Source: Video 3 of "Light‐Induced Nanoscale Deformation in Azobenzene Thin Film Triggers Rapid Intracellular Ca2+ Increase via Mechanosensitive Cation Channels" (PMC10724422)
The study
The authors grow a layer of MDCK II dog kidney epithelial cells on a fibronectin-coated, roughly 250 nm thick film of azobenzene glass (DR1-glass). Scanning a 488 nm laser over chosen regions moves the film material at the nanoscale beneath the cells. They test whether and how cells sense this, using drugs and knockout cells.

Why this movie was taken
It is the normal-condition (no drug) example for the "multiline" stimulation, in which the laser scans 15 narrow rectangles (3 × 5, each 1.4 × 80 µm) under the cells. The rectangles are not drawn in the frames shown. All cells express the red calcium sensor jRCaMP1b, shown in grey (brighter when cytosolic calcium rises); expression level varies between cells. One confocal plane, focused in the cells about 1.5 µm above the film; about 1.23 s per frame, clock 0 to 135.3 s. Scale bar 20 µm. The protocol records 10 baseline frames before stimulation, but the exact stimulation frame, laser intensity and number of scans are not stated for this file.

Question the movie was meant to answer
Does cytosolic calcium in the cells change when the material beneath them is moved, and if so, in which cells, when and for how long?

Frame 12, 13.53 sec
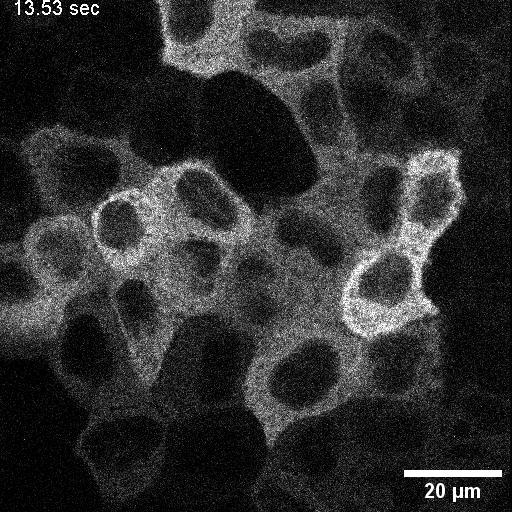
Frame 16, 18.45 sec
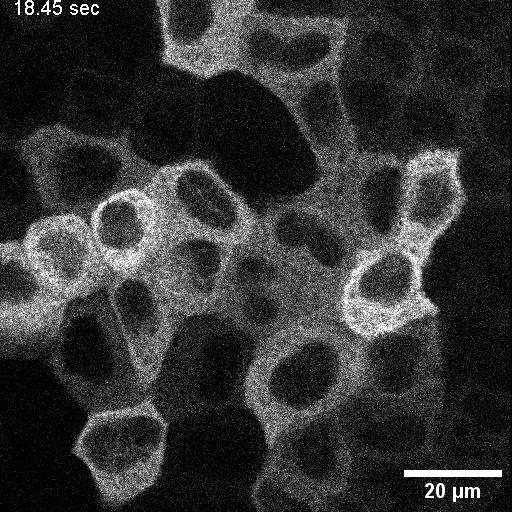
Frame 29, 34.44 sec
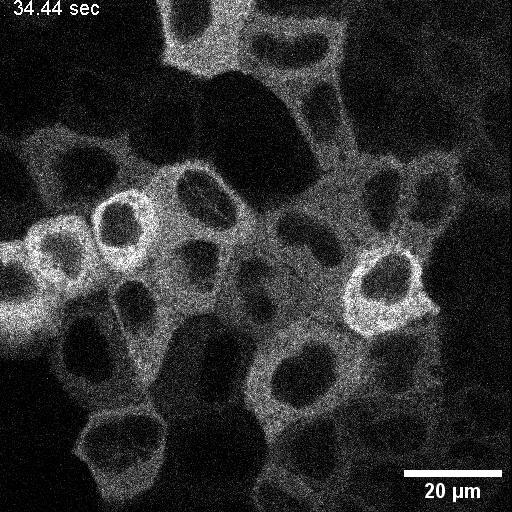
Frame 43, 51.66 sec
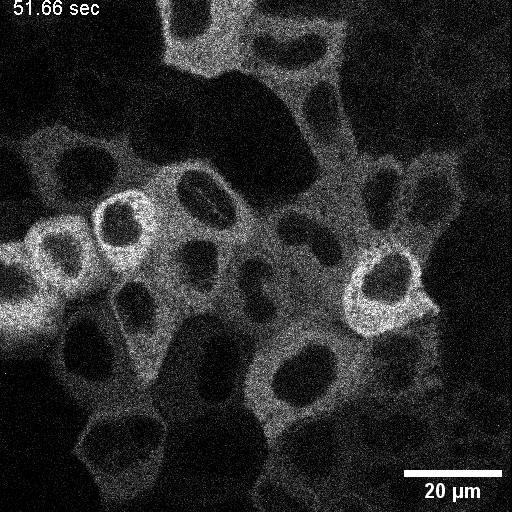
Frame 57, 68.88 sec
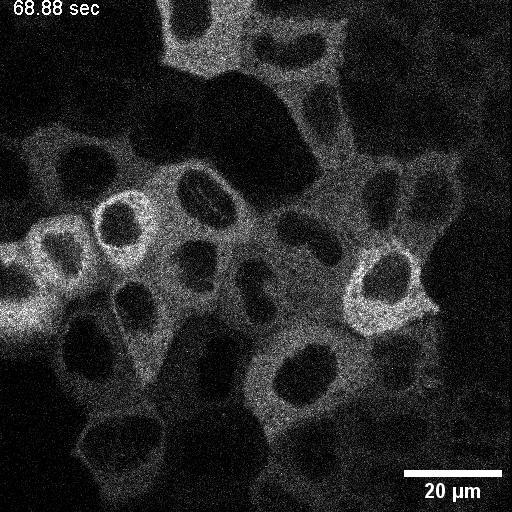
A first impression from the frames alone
Nuclei of persistently bright cells become notched and angular, and do not return to their early shape. Seen: at 13.5-14.8 s the small round cell's nucleus is nearly circular. By about 27-31 s it has a notch on the side with the thickest cytoplasm, and the notch is still there at 135 s although jRCaMP1b has lost about half its rise. The neighbouring nucleus changes from a broad oval to a narrower, angular shape. The notes recorded loss of area; the local indentation and its persistence are additional. Established: actomyosin, perinuclear actin and osmotic changes can reshape nuclei, and high calcium can activate myosin. Inference: sustained calcium, or the lasting film relief, may indent the nucleus from one side, or the nucleus may have tilted or lifted so that the plane cuts it differently. If real, a response lasting seconds leaves a mechanical change lasting minutes.

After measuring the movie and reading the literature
Nuclei shrink while cell calcium stays high
In 13 of 15 measured cells whose calcium stayed high, and in none of 6 with brief or weak rises in the same two movies, the nuclear outline in the imaged plane shrank by at least 5%, but a lasting new notch was seen in only one nucleus.

What is missing comes first. There is one focal plane and no nuclear label, no myosin or calcium-chelator movie, and no map of the film. The cause of any nuclear change is therefore untested.

The solid finding is a smaller nuclear outline. Across this movie and the thapsigargin movie, 13 of 15 nuclei in cells with sustained calcium lost at least 5% of their area, against 0 of 6 in cells with brief or weak rises. In the small round cell it fell from 71 to 57 µm² and ended at 63 µm². A second edge method agreed in direction in all 12 nuclei checked, and the loss followed the brightness jump by about 10-30 s, so display and saturation do not explain it. Unchanged neighbours exclude global defocus. By the end, 11 of the 13 shrinking nuclei had partly recovered, so 'do not return' is only partly right for area.

The notch is weaker. In the round cell a spot that was already flat became concave by about 0.2 µm, one pixel. After matching noise it exceeded the baseline range in 2 of 3 late windows. Of five nuclei given this test, only this one gained a concavity. The touching nucleus was notched before stimulation.

Several results go against a simple story. Two cells with sustained calcium did not shrink. One knockout nucleus with a brief rise read 0.90. Cytochalasin D nuclei appeared larger at once, which may be focus. Nuclear edges widened in two shrinking cells, as tilt or lift could give, and vacuole sizes were mixed.

The best reading is that sustained calcium accompanies a smaller nuclear section, with existing facets sharpened. True compression is about 40% likely and lift or tilt about 35%. Lasting film relief is unlikely as the main cause, because brief-calcium cells in the same field kept their area and the round nucleus moved in from all sides, but the stimulation lines are not shown.

The source paper does not report nuclear shape. Fig 3B shows this field and Fig S5C shows fixed nuclei already folded. The nearest paper opened, PMC7486942, reports a rapid calcium-linked decrease in nuclear volume with compression and relaxation in MCF10A cells. PMC5140269 describes a calcium-triggered perinuclear actin ring in MDCK cells. What remains new is the stimulus and cell type, and one notched nucleus. I score it as a new case of a known kind.

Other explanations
1. Vertical lift or tilt of single nuclei, so that the fixed plane, near the nuclear base, cuts a smaller section. For: responders only; wider edges in B and N; one vacuole reading falls. Against: steady edge in A, two vacuoles stable. Not excluded, about 35%.
2. Permanent film relief indenting the nucleus. Against: brief-calcium cells C and D in the same field do not shrink; area recovers in 11 of 13; loss is all-round in A. Stimulation lines are not drawn, so whether C and D or the notch lie on a line is untested. About 5% as main cause of area loss; a contribution to the notch in A is not excluded.
3. Noise, display or saturation. Against for area: count thinning, gradient edges in 12 of 12 nuclei, delayed onset; about 5%. For the persistent notch in A: about 35% that it is only a pre-existing facet better resolved, since the middle window falls within noise.
4. Osmotic cell shrinkage through calcium-activated channels. Compatible with the area loss; no volume measurement; one possible force within the best explanation.
5. Global focus shift. Excluded in the main movie by unchanged neighbours. It may explain cytochalasin D, where apparent area rises at once in responders (C1, C3, C10: 1.11-1.15) and in weak responders. Taken at face value those nuclei grow, which goes against a universal calcium-shrinkage rule or points to a need for actin; the movie cannot tell which.

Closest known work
PMC7486942 (opened; Nat Commun 2020) is nearest. In MCF10A epithelial cells given thapsigargin, onset of calcium release 'correlated with a rapid decrease in nuclear volume', then compression and relaxation pulses tracking calcium oscillations; nuclear area in Fig 4d (42 cells); delta50 LaminA reduced compression by 48%. Same: calcium-linked, relaxing loss of nuclear area. Different: drug rather than film movement, MCF10A rather than MDCK; no notch in the passages read. Left as new: the stimulus and cell type, and one notched nucleus.

PMC5140269 (opened; eLife 2016). In MDCK cells, shear or ionomycin raises calcium and builds a perinuclear actin ring for a few minutes. Plausible force source; no nuclear shape result in the passages read.

PMC12868199 (opened). Calcium-dependent perinuclear actin rim; no match for nuclear shape, area, volume or shrinkage.

PMC6872576 (opened). Calcium transients trigger nuclear actin; volume only as background in the passage returned.

PMC13650492 (abstract only). Nuclear wrinkles with changing cell geometry in epithelial cells.

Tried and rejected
Maximum hull-notch depth: unstable in lobed or dim nuclei, so replaced by fixed-angle depth with bootstrap and count thinning. T3 as a new notch: already 0.45 µm at baseline, 0.50 at frames 46-60, 0.61 at the end, so at most a deepening. T6 (brief rise): 0.14 to 0.16, unchanged. C: fluctuates 0.04-0.26 with no trend, so changes of about 0.1 µm in one nucleus are unsafe. Nuclei with baseline area error of 3.5% or more were dropped from the pooled test; DECMA1 nuclei kept read 0.95-1.09 and KO nuclei 0.90-1.05. Fold contrast in G rose 0.14 to 0.27 of cytoplasm, partly at once with calcium, so folding is not separable from visibility. Darker interior and vacuole size as proof of compression: both withdrawn, because of contrary cases. Cytochalasin D as an actin test: rejected because of the immediate jump.

